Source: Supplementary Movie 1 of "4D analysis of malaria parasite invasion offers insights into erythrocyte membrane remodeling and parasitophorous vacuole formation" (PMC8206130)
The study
The authors film live Plasmodium falciparum (3D7 strain) invading human erythrocytes in 3D over time, and ask how the host cell membrane and the parasite behave during invasion and where the membrane of the vacuole that houses the parasite comes from.

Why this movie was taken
It is the basic description of the imaging method, with no inhibitor named. Purified late-stage parasites (schizonts) are stained and added to separately stained erythrocytes. Cyan is MitoTracker Deep Red, a mitochondrial dye that marks the parasite; magenta is Di-4-ANEPPDHQ, a dye in the erythrocyte membrane. A title card with the colour key comes first, then a 3D rendering that may be cut open or shown from different angles. The matching figure used one volume per 8.4 s, 168 planes 158 nm apart; the chamber was set to 36°C. A clock is at lower right (h:min:s), and a scale bar at lower left (2 µm in the last frame; it may change with zoom).

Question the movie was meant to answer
What do the parasites do around the erythrocytes, and what happens to the shape and membrane of the erythrocytes over time?

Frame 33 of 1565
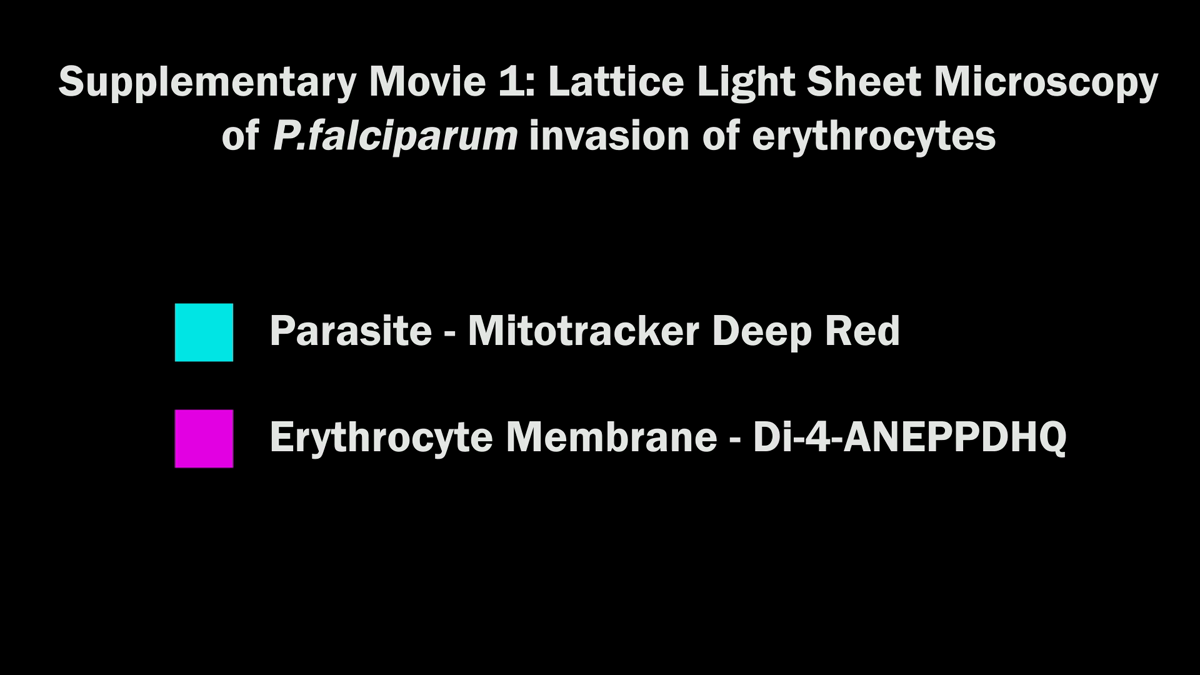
The system pairs a hunter with a nearly passive host. *Plasmodium falciparum* merozoites, about 1–2 µm long, form inside a schizont and, once it ruptures, must enter a new erythrocyte within minutes. The mature human erythrocyte has no nucleus and no endocytic machinery to speak of, only a lipid bilayer tied to an elastic spectrin–actin skeleton. From other work, a merozoite first attaches and deforms the host membrane, then reorients its apex and secretes rhoptry and microneme proteins. These build a tight junction (AMA1 bound to RON2), through which its actin–myosin motor drives it inward. The parasite ends up in a parasitophorous vacuole, and the erythrocyte often shrinks into a spiky echinocyte before recovering.

The two dyes let this movie follow both partners. MitoTracker accumulates in the parasite's energized mitochondrion, and an erythrocyte lacks mitochondria, so the signal should mark parasites. Di-4-ANEPPDHQ sits in the erythrocyte bilayer, so it can report buckling and whether host lipid surrounds the entering parasite, although parasite lipids secreted unlabelled into the vacuole would escape it.

No cells are visible yet: this frame is only the title and key, so it says nothing about whether schizonts have ruptured or erythrocytes have been contacted.

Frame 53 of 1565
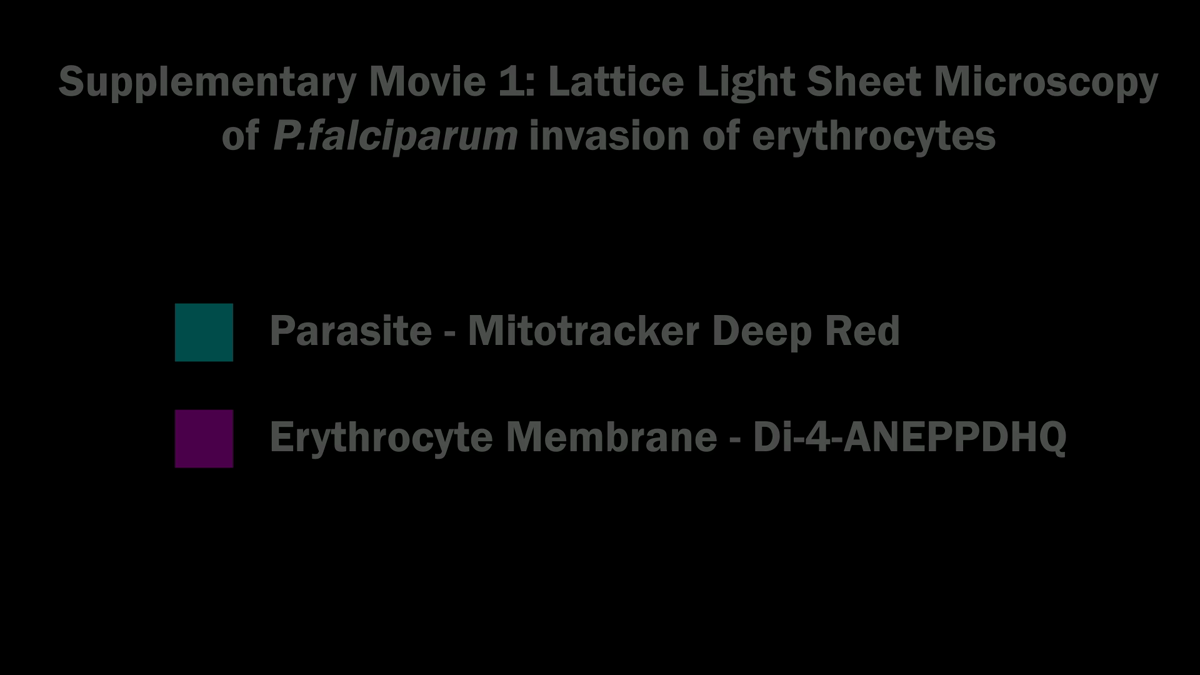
Neither parasites nor erythrocytes have come into view yet. Only the title and key are fading out, so the dimming of the two dye labels is an editing transition and says nothing about mitochondrial potential, dye loss or bleaching. No biological time can be read from this interval, and the state of the schizonts and the host membrane at the start of filming remains unknown.

The first volume should settle two things: whether the MitoTracker signal sits in compact clusters, as expected for merozoites still packed in a schizont, or in scattered single spots, as expected after egress; and whether the erythrocytes start as smooth biconcave discs. That resting shape is the baseline needed before any later dent or spike can be attributed to a parasite, because staining, contact with glass or illumination can also make erythrocytes crenate.

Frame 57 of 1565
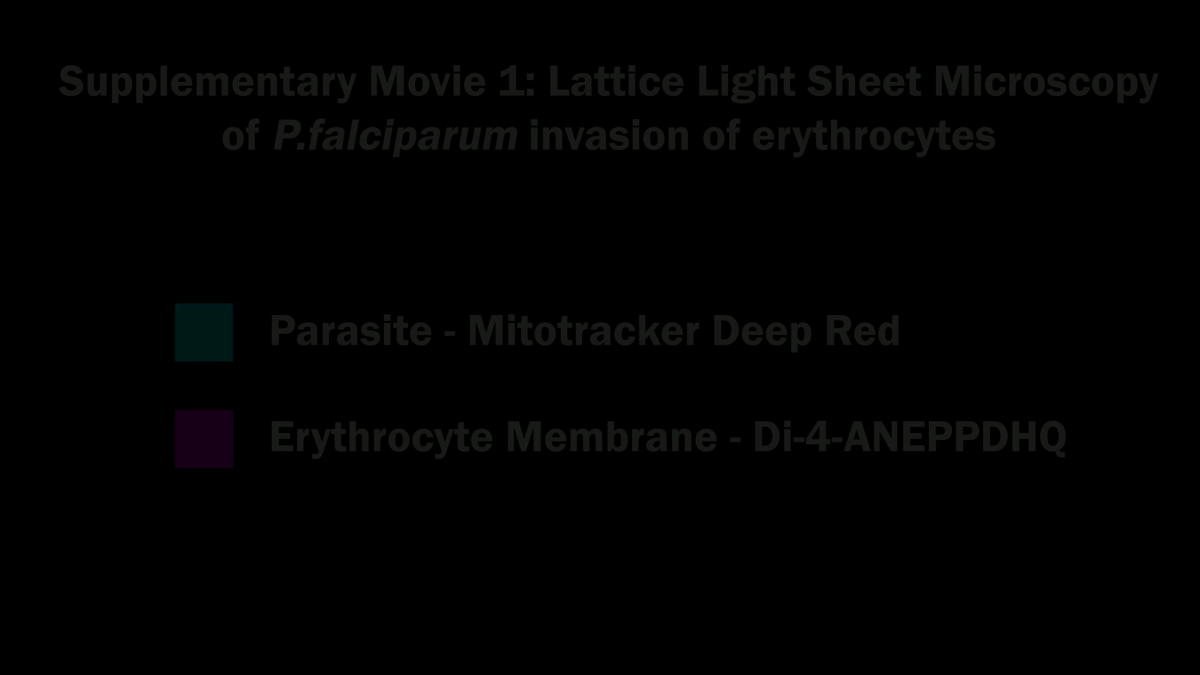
The parasites and erythrocytes are still out of view: the title key has only faded further, and brightening the frame reveals no cells behind it. Nothing can therefore be said yet about egress, attachment or host membrane shape, and no biological time has passed that this movie can report.

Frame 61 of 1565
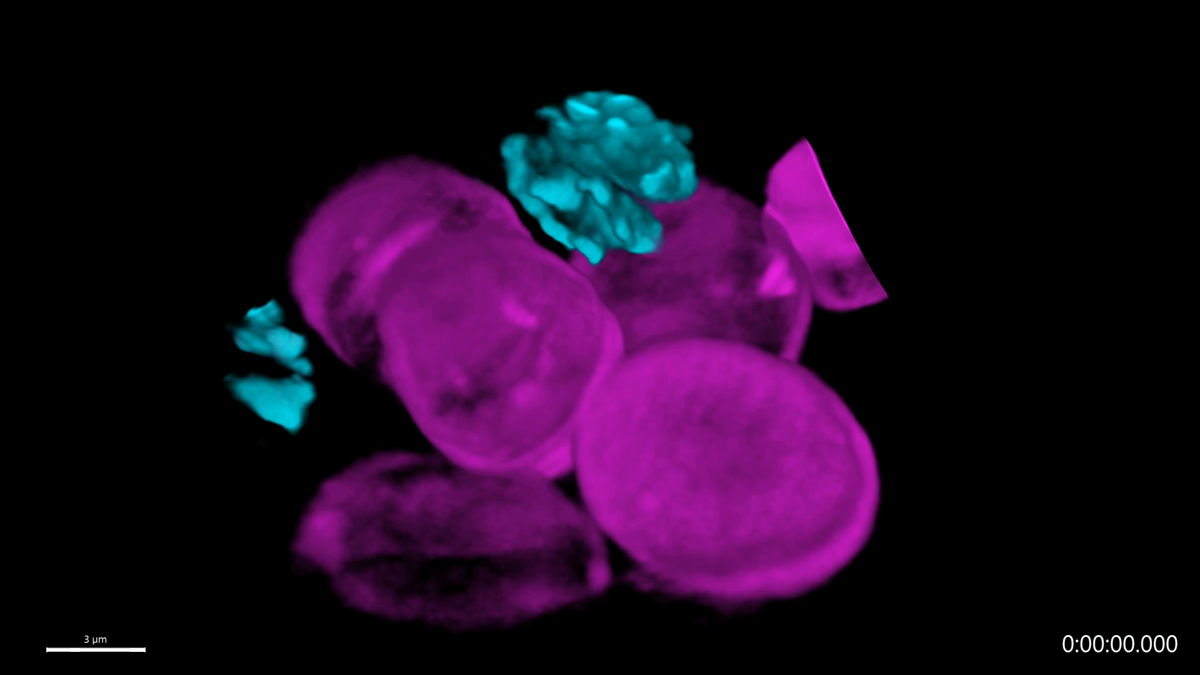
The parasites start mostly packed together. At clock zero, MitoTracker marks a lobed cluster about 5–6 µm across, lying against or just above the erythrocytes. That size and tight grouping fit a late schizont whose mitochondria have been, or are being, parcelled out to daughter merozoites. Egress therefore probably has not happened here, though the schizont's own host membrane shows no Di-4-ANEPPDHQ, as expected from separate staining, so its integrity cannot be judged. A smaller group of fragments on the far side of the erythrocytes could be a few free merozoites or a second schizont cut by the volume's edge, as one erythrocyte clearly is.

The host cells supply the needed baseline: about half a dozen, smooth-edged and unspiked, one a broad disc with a raised rim. Their brighter patches may be folds or places where neighbours press together. No MitoTracker signal is evident inside them, so nothing yet points to invasion.

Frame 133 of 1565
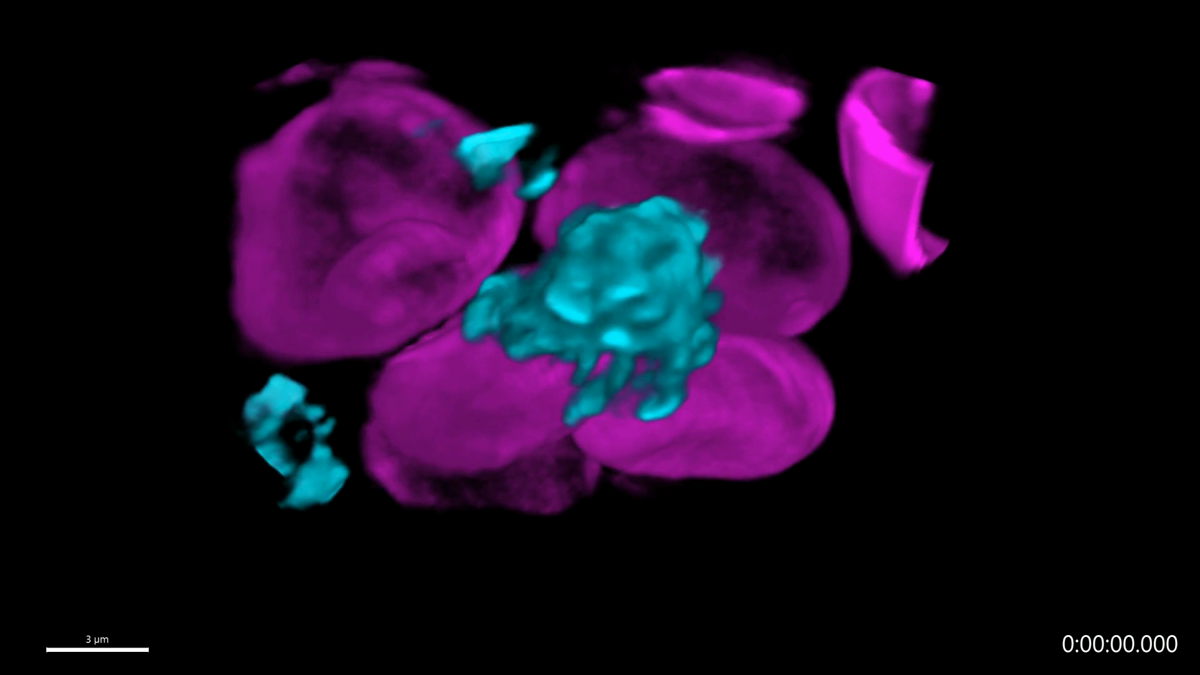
The parasites and erythrocytes have not moved on biologically: the clock still reads zero and the same volume is simply being turned, so the cluster's apparent descent onto the host cells is not attachment.

The new angles strengthen the case for segmentation before egress. The movie's own label calls the main cluster a mature schizont, and its MitoTracker signal resolves into many finger-like lobes, roughly 1 µm wide and 1–2 µm long, packed around an unstained gap. That fits nearly finished merozoites grouped around the residual body, which in mature schizonts holds the digestive vacuole and haemozoin, although neither is labelled here. Lobes this broad could also mean the dye spreads beyond each mitochondrion.

The smaller group also surrounds a hollow, making a second schizont, perhaps cut by the volume's edge, likelier than free merozoites. Another fragment lies near a different erythrocyte. The host cells, labelled uninfected, show smooth rims and shallow concavities, with no spikes and no MitoTracker evident inside.

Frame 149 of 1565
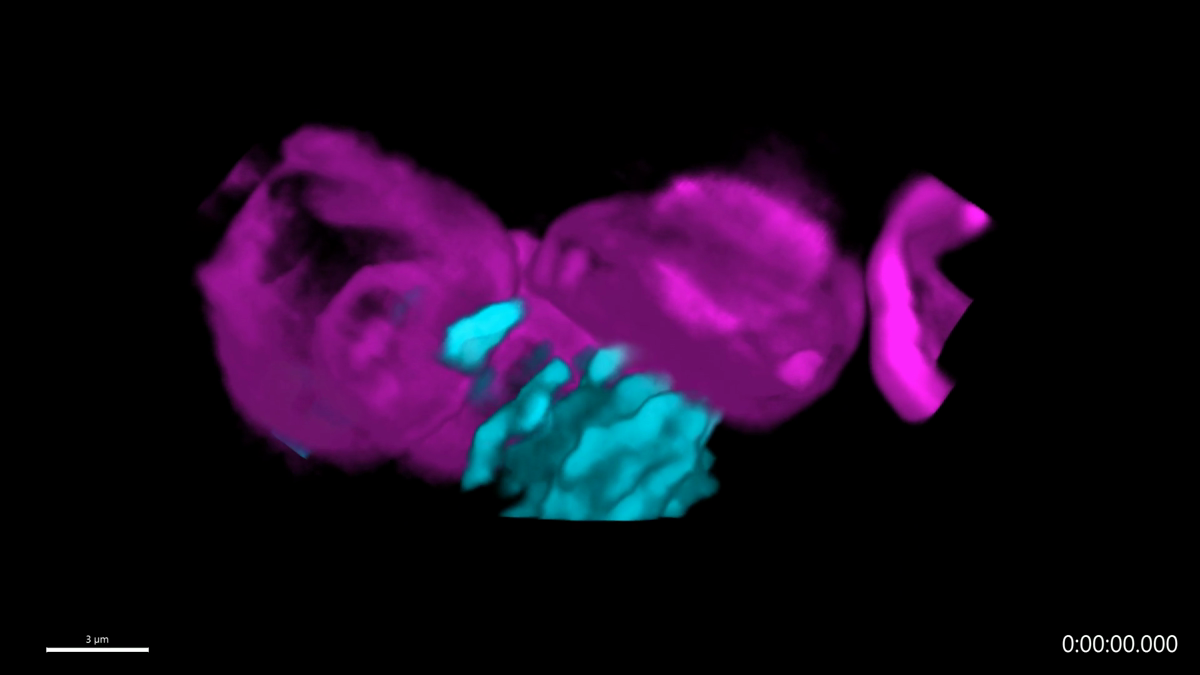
The parasites and erythrocytes are still held at clock zero. The volume is only being tilted, so the second schizont slipping out of sight behind an erythrocyte is not egress or movement.

The side view shows that the main schizont lies to one side of the erythrocyte layer, touching or nearly touching it, with no MitoTracker evident inside any host cell. Its lobes still form one compact mass, consistent with merozoites not yet released. The mass ends in a flat face, which is almost certainly the edge of the imaged volume. The earlier 5–6 µm is therefore a minimum size, and some merozoites may lie out of view.

The erythrocytes keep smooth outlines. One has a compact membrane-dye patch about 1 µm across, already faintly visible before; it is probably a fold or small internal vesicle, with no parasite signal beside it. It belongs in the baseline, because a similar spot later would not by itself indicate invasion.

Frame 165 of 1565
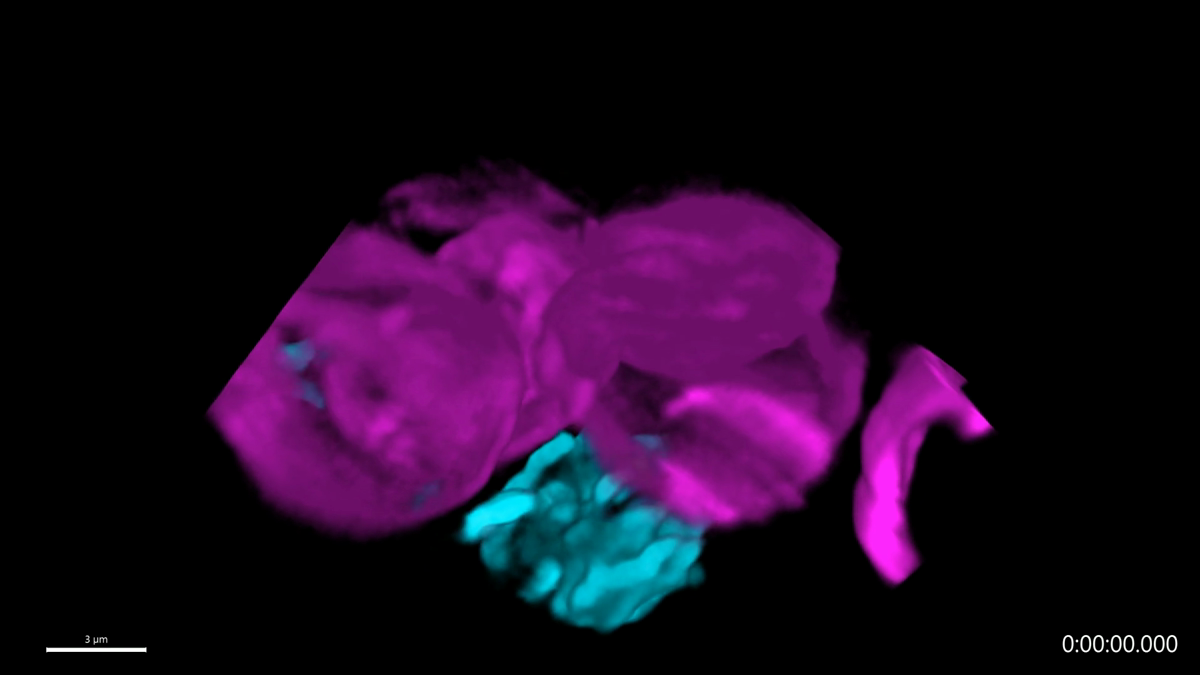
The parasites and erythrocytes are still at clock zero: the view is only tilting further, so neither the schizont slipping partly behind an erythrocyte nor the loss of the small membrane-dye patch from view is a biological event.

The main schizont now shows more of its interior. Its MitoTracker lobes curve around a poorly stained centre, supporting merozoites still arranged around a residual body and not yet dispersed. Faint MitoTracker also shows through one erythrocyte, but it shifts against that cell's central dimple as the view turns. It therefore probably lies at another depth, most likely the second schizont behind a translucent host membrane, and not an internalized parasite.

The erythrocytes remain unspiked. The bright paired ridges do not belong to the erythrocyte behind them: they are the two rims of a thin slice of another host cell, cut by the volume's edge, which has swung in front as the view tilted. Sliced cells like this appear as bright hollow shells, as expected for a dye held in the bilayer.

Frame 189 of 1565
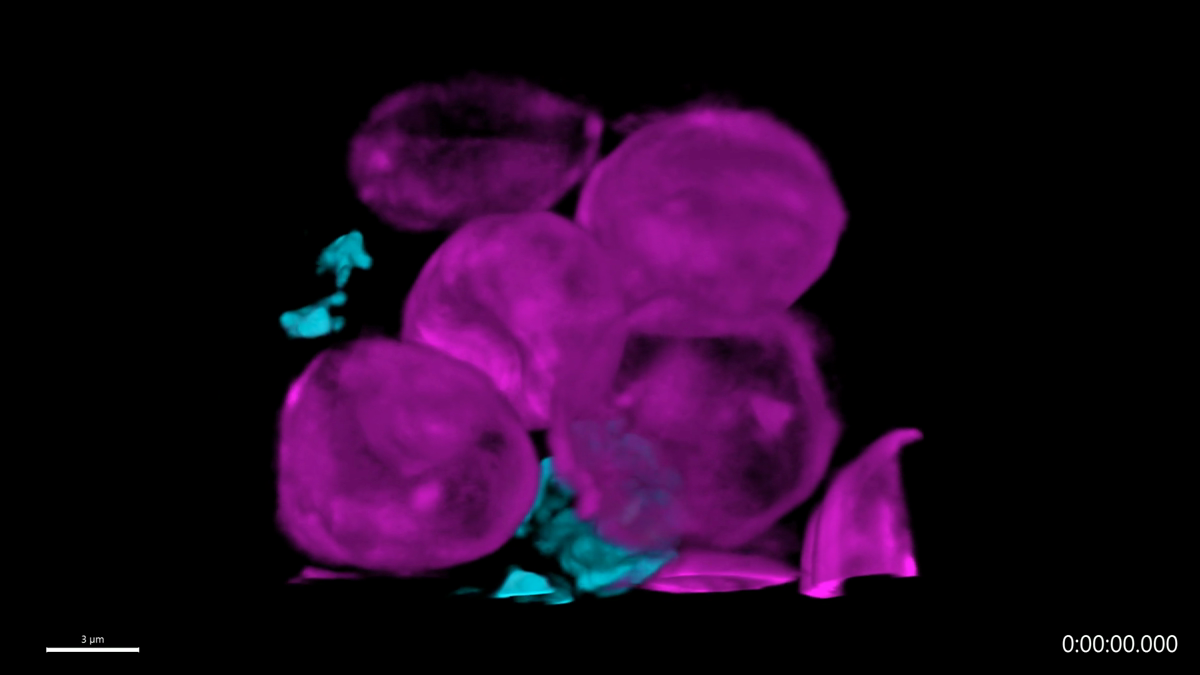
The parasites and erythrocytes are still at clock zero; only the viewpoint turns, so the second MitoTracker group emerging from behind an erythrocyte is not escape. It now stands clear of every host cell, confirming that those parasites are outside. They form two small clumps, each about 1.5–2 µm across, beside the volume's edge, where the neighbouring erythrocyte also looks flattened. A schizont cut by that edge still fits, but a few free merozoites cannot be excluded.

The main schizont now shows partly through an erythrocyte, dimmed by the overlying membrane signal; this is overlap in depth, not invasion. The volume's floor truncates this schizont as well as the thin slice of erythrocyte beside it, so some of its merozoites may lie out of view.

The more complete erythrocytes are about 8 µm wide and unspiked, as expected at rest. One has a compact internal membrane-dye patch without MitoTracker beside it, so such patches exist before any visible invasion.

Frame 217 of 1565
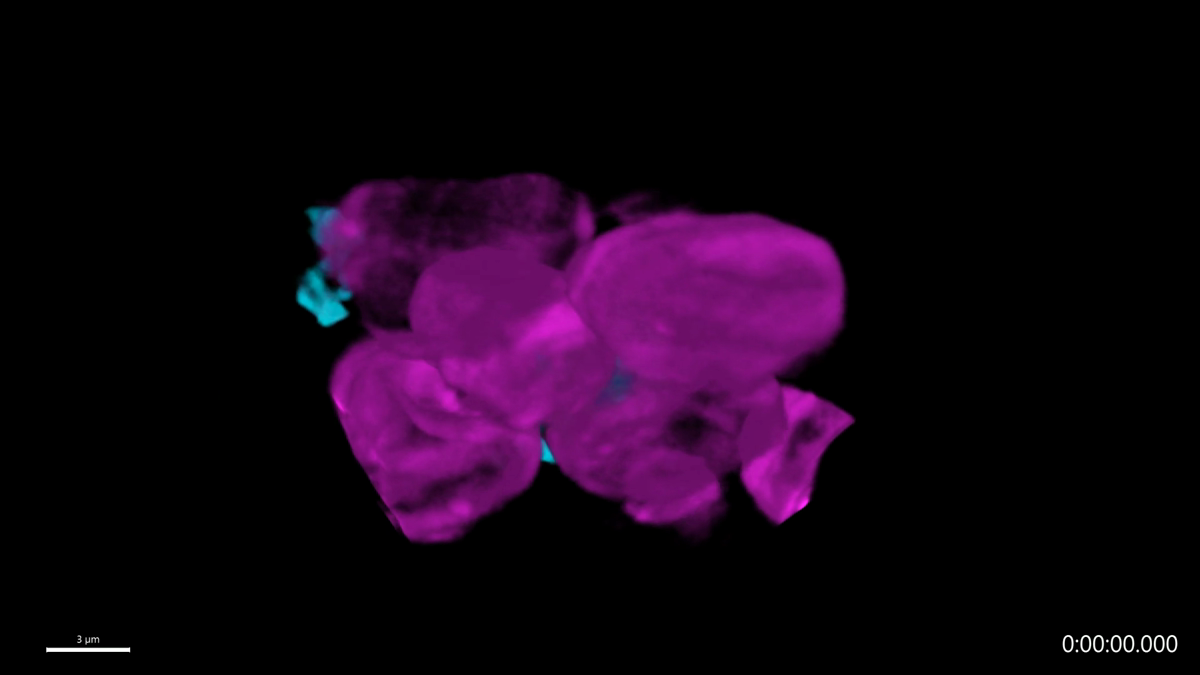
The parasites and erythrocytes remain at clock zero while the volume tips towards an edge-on view, so the main schizont's near disappearance is neither egress nor entry. Its MitoTracker signal slides across the overlying erythrocyte and reappears faintly in the gap between neighbouring host cells. That parallax puts the schizont behind the erythrocytes and supports the earlier reading of overlap, not invasion. The second parasite group likewise passes partly behind its neighbour.

The tilt says more about the host cells. A broad erythrocyte foreshortens into an oval, as expected for a flattened disc, and the others show curved hollows without spikes. From other work, this surplus membrane area lets an erythrocyte bend and wrap with little stretching. Straight, planar faces are cuts at the volume's edge, not deformation by parasites. The angular membrane-dye patch in the erythrocyte over the schizont narrows to a sliver as it turns, so it is more likely a fold or sheet than a round vesicle.

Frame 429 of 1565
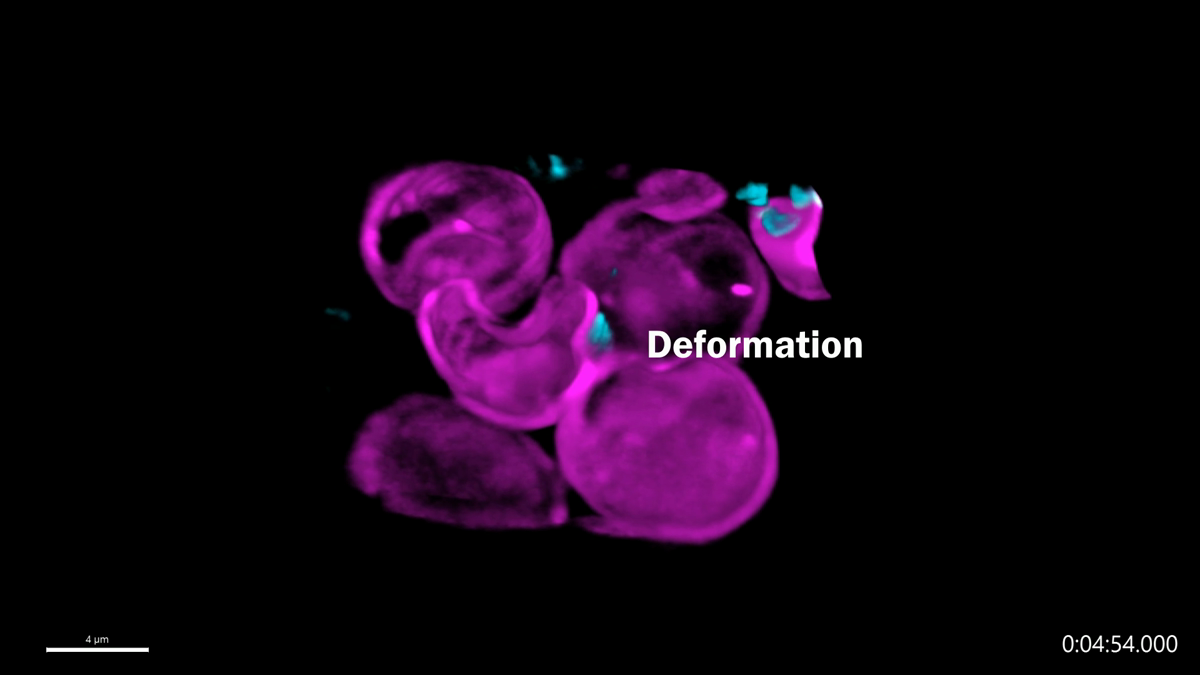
The main schizont has egressed, and its merozoites are now reaching host cells. Its MitoTracker rosette was still compact at 3:57, had begun to open by 4:12, with single parasites already at the erythrocyte sliver, and was broken up at the movie's "Merozoite Egress" label (4:21). A wait of minutes thus ended in release within about 15–25 seconds. From other work, protease cascades first rupture the vacuole, then the old erythrocyte membrane; neither membrane is visible here. Separate units about 1–1.5 µm across confirm packaged merozoites, which spread over several erythrocytes by 4:38.

MitoTracker already lies near the junction where three erythrocytes meet by about 4:46. At 4:54 a merozoite sits there, and the flank of the cell beside it bends inward around it, at the movie's "Deformation" label. Adhesion by EBA and Rh ligands plus parasite actomyosin force probably drives this; cytochalasin D weakens such deformation (PMC4344246). The dent does not show entry.

The rendering has also been cut open. The deep cup in that same erythrocyte appears as the section advances through a single held volume, so it is largely its dimple seen in section, and most of the merozoites' disappearance is not invasion.

